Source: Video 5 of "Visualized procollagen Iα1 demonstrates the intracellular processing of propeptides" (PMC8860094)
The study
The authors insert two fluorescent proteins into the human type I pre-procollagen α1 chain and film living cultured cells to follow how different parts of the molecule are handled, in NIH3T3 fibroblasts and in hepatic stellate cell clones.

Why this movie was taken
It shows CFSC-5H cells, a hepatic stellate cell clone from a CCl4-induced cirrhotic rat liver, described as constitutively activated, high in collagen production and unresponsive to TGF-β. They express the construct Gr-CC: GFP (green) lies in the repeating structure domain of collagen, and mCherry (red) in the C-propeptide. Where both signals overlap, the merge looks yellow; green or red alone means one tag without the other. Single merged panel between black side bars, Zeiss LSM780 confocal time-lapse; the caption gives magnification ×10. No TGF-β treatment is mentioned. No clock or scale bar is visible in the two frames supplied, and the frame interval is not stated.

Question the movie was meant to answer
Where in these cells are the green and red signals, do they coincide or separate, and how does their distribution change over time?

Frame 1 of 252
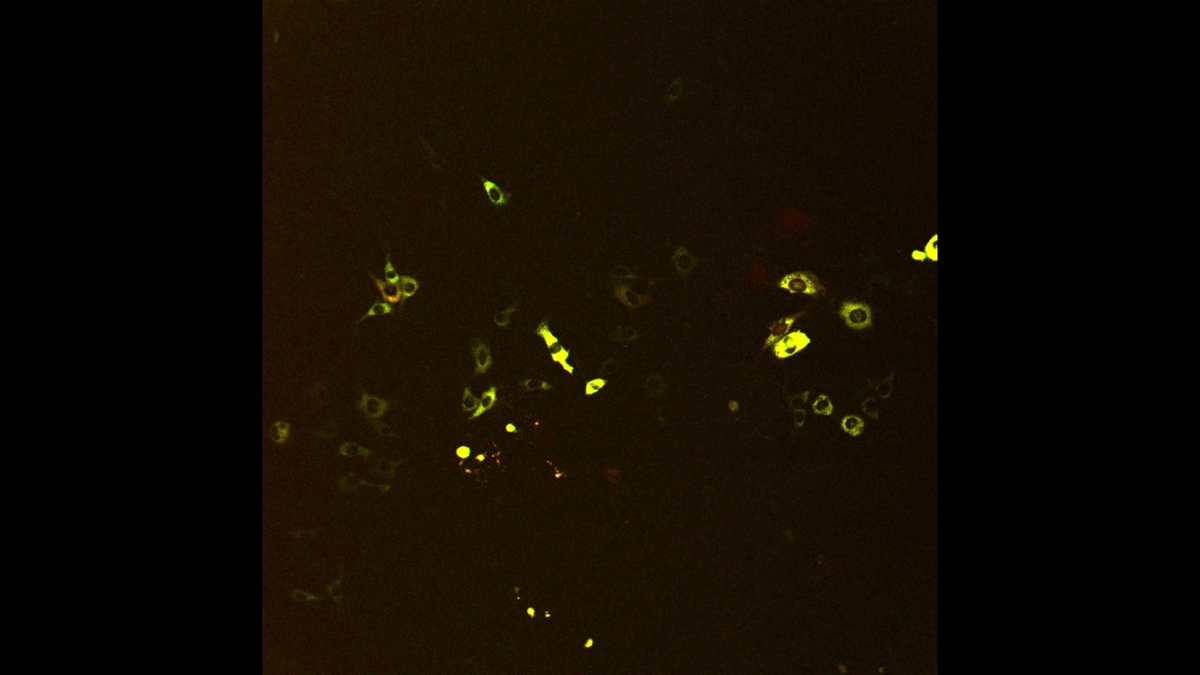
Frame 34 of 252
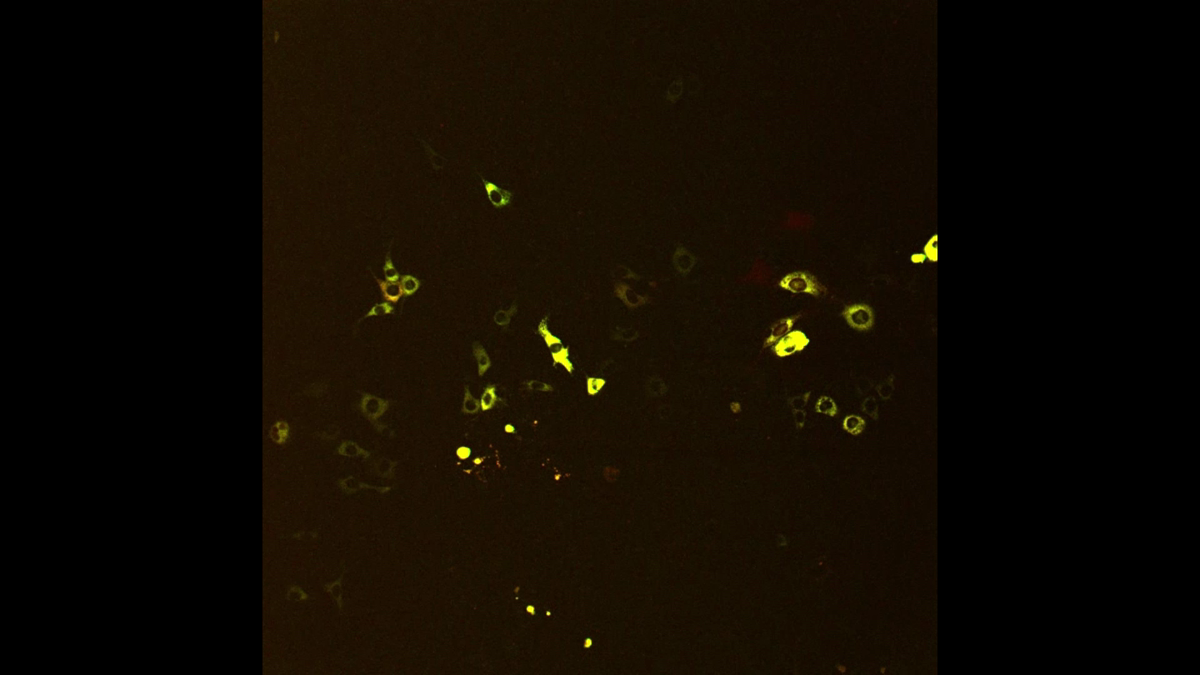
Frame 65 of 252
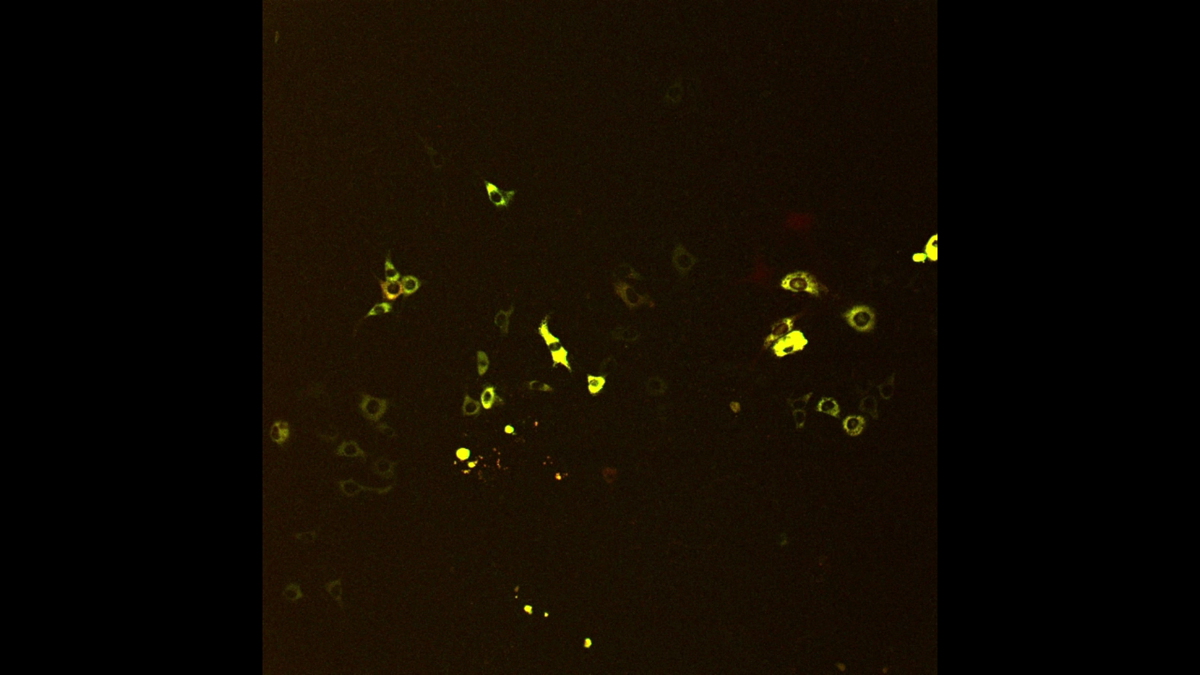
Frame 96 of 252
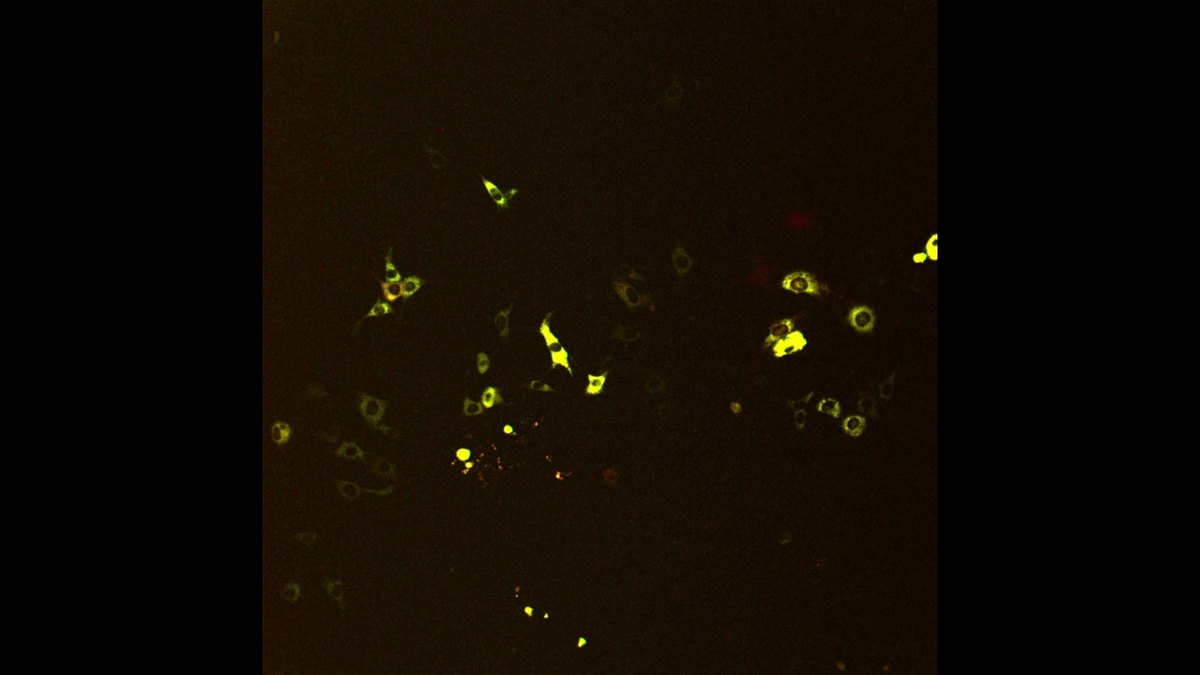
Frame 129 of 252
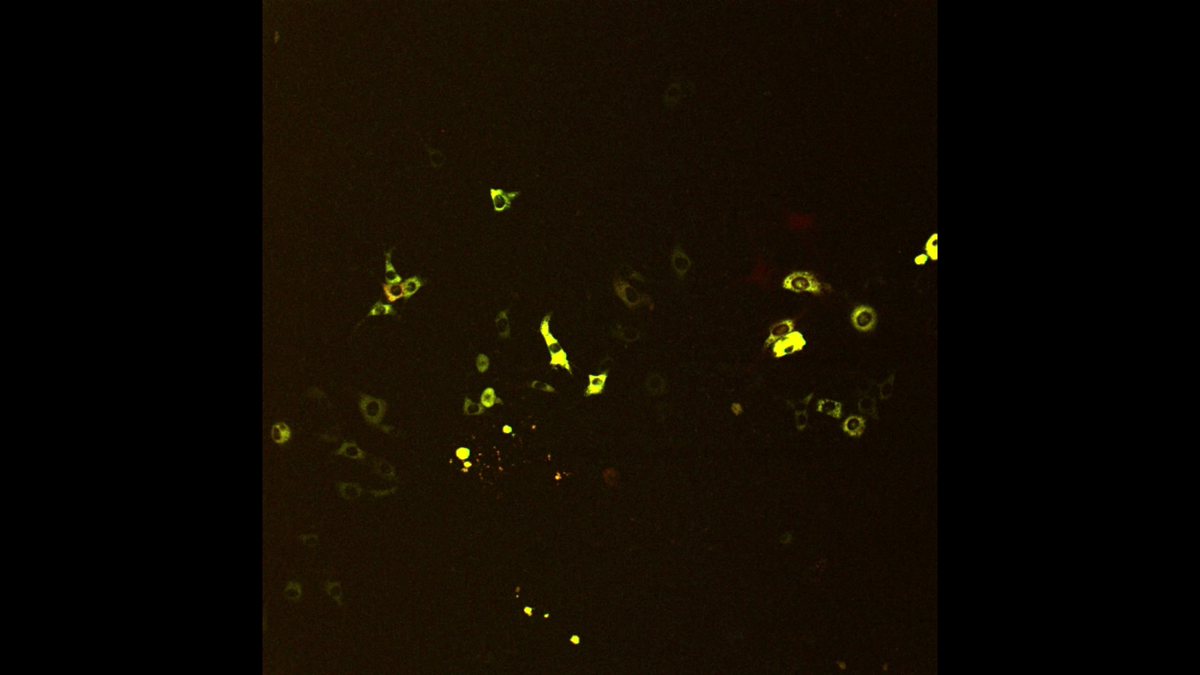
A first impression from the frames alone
One cell gains both tags while its mCherry/GFP ratio drifts toward balance. Seen: the cell brightens throughout and looks steadily less GFP-dominated. My earlier measurements gave a ratio rising from about 0.58 to 0.75, with mCherry up about 2.4-fold and GFP up 1.9-fold. The clustered cells keep their ratios, so a field-wide bleaching or detector change is a poor explanation. Established: mCherry matures more slowly than GFP in yeast, so a young pool of intact procollagen would begin GFP-rich. Inference: this is probably a recently expressing cell approaching steady state. The alternative is that the GFP-bearing domain leaves or is degraded while C-propeptide stays behind. The ratio could therefore report the age of the procollagen pool in a single cell, which would complicate reading colour as cleavage.

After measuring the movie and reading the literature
One brightening cell slowly turns less green
In a film of liver scar-forming cells making a two-colour collagen, one cell out of 17 tracked objects shifts from strongly green towards yellow far more than the rest, but the film cannot say whether this reflects young protein, different cutting or loss of the two ends, or a change in the depth being imaged.

This procollagen carries GFP in the collagen domain and mCherry in the C-propeptide, so the paper reads colour as processing. One isolated CFSC-5H cell in Video 5 brightens and becomes less green. I asked whether the change is real and what it can mean.

The deciding tests for the first reader's explanation, a tag swap, a translation block, raw z-stacks and a known frame interval, cannot be run here. The kinetic test that could be run came out against it: a maturation model fits worse than a straight line, with the caveat that total GFP is clipped.

The change is real in the displayed data. The 252 frames are about 42 time points. With saturated pixels and margins removed, mCherry/GFP climbs from 0.505 to 0.674, in four of four matched GFP bins and as an offset-free slope. Clipping and background do not create it, though they blur the fold gains of 2.24 for mCherry and 1.75 for GFP.

The control statement needs correcting. Of 16 other objects, 12 also drift red, median +0.064 in log units, as bleaching or background could give. None of the 16 reaches the target's +0.283, which is about +24% after drift correction. Still, it is one cell, chosen because it stood out.

The cause is undecided. Transient transfection makes a recently expressing cell plausible, and added signal has a ratio near 0.98, like other cells. But none of three other strongly brightening objects rises comparably, and in the target's unsaturated part GFP falls while red stays level, which suits a changed balance of the two domains as well as maturation. The text reports no free C-propeptide in bulk lysates; I did not view that blot.

Imaging depth is a live rival. In Video 6, a bottom-to-top series, ratios differ between planes in eight of eight readable objects, and beyond the target's corrected change in two. The target retracts its tip between frames 109 and 121. Yet its colour changes fastest before that and slowest during reshaping.

None of five other movies shows a matching case; a blebbed object in Video 7 and two dimming ones in Video 8 drift partway. Video 6 could not test it. Fig 6B shows this field but enlarges another cell, with no ratio over time. TimerQuant already says such ratios change until steady state. What remains is a modest single-cell caveat: a real colour drift of unsettled cause.

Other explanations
1. GFP clipping: inflates the whole-cell figure, but the rise survives removing saturated pixels with 2-4 px margins and fixed GFP bins. Not sufficient.
2. Bleaching or field drift: real, median +6.6%; the target changes about four times as much in log terms. Not sufficient alone. The V8 and V7 drifts show that rises of 0.1-0.2 ln occur without clear GFP accumulation.
3. Depth or height, 30%: in V6, bottom to top by its caption, the ratio varies between planes by at least about 0.12 ln in 8 of 8 readable objects, and exceeds the target's corrected 0.22 in 2 of 8 (scan bleaching could add to this). The target retracts its upper-left tip between frames 109 and 121 and then looks sharper and vacuolated (gradient 55 to 73). Against: drift is fastest (0.0112 ln per time point over the first 19) before that and slowest (0.0034) in the reshaping phase; detrended ratio does not follow sharpness positively (-0.34).
4. Changed processing, secretion or loss of the GFP domain, 25%: for it, median GFP in the unsaturated part falls with red unchanged, and at the end total GFP dips slightly while red rises. Against simple loss: total GFP rises for most of the movie. The text says bulk CFSC-5H lysates show no free C-propeptide (Fig S16 as described; figure not viewed).
5. Slow mCherry maturation, 25%: see best explanation. The fitted lag is 4 to 29 time points depending on assumed turnover; no frame interval was found in the passages read, so it cannot be compared with known times.

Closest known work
PMC4725204 (TimerQuant, opened) is nearest: it models tandem timers, where the slow/fast colour ratio depends on protein age, responds to production changes, and should be near steady state before snapshots are read. Same: a green/red fusion whose ratio may move toward steady state. Differs: both FPs sit on one uncut tag, in zebrafish Cxcr4b. Left as new: only that the same caveat might apply to this cleavable procollagen reporter, from one cell and unproven.
PMC12350768 (opened in passages): sfGFP-mCherry timer on Nrf2 in HeLa cells, relying on slower mCherry maturation; different protein, and sfGFP instead of EGFP.
PMC6548237 (abstract only): tandem timers in plants.
PMC12012225 (abstract only): live mNG-COL1A2 imaging, one collagen tag.
No paper found in the searches applies the timer caveat to dual-tagged procollagen.

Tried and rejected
Saturation as the whole cause (rejected by unsaturated, GFP-matched bins). Background offset (rejected by offset changes and an offset-free slope). Field-wide drift as the whole cause (rejected). 'Any brightening cell turns redder' (rejected). Maturation model better than a line (not supported). Starting ratio against drift returned no value because of a missing entry, and was not used. Two single-channel views were cropped beside the cell and were not used. One V8 script failed and was rerun.

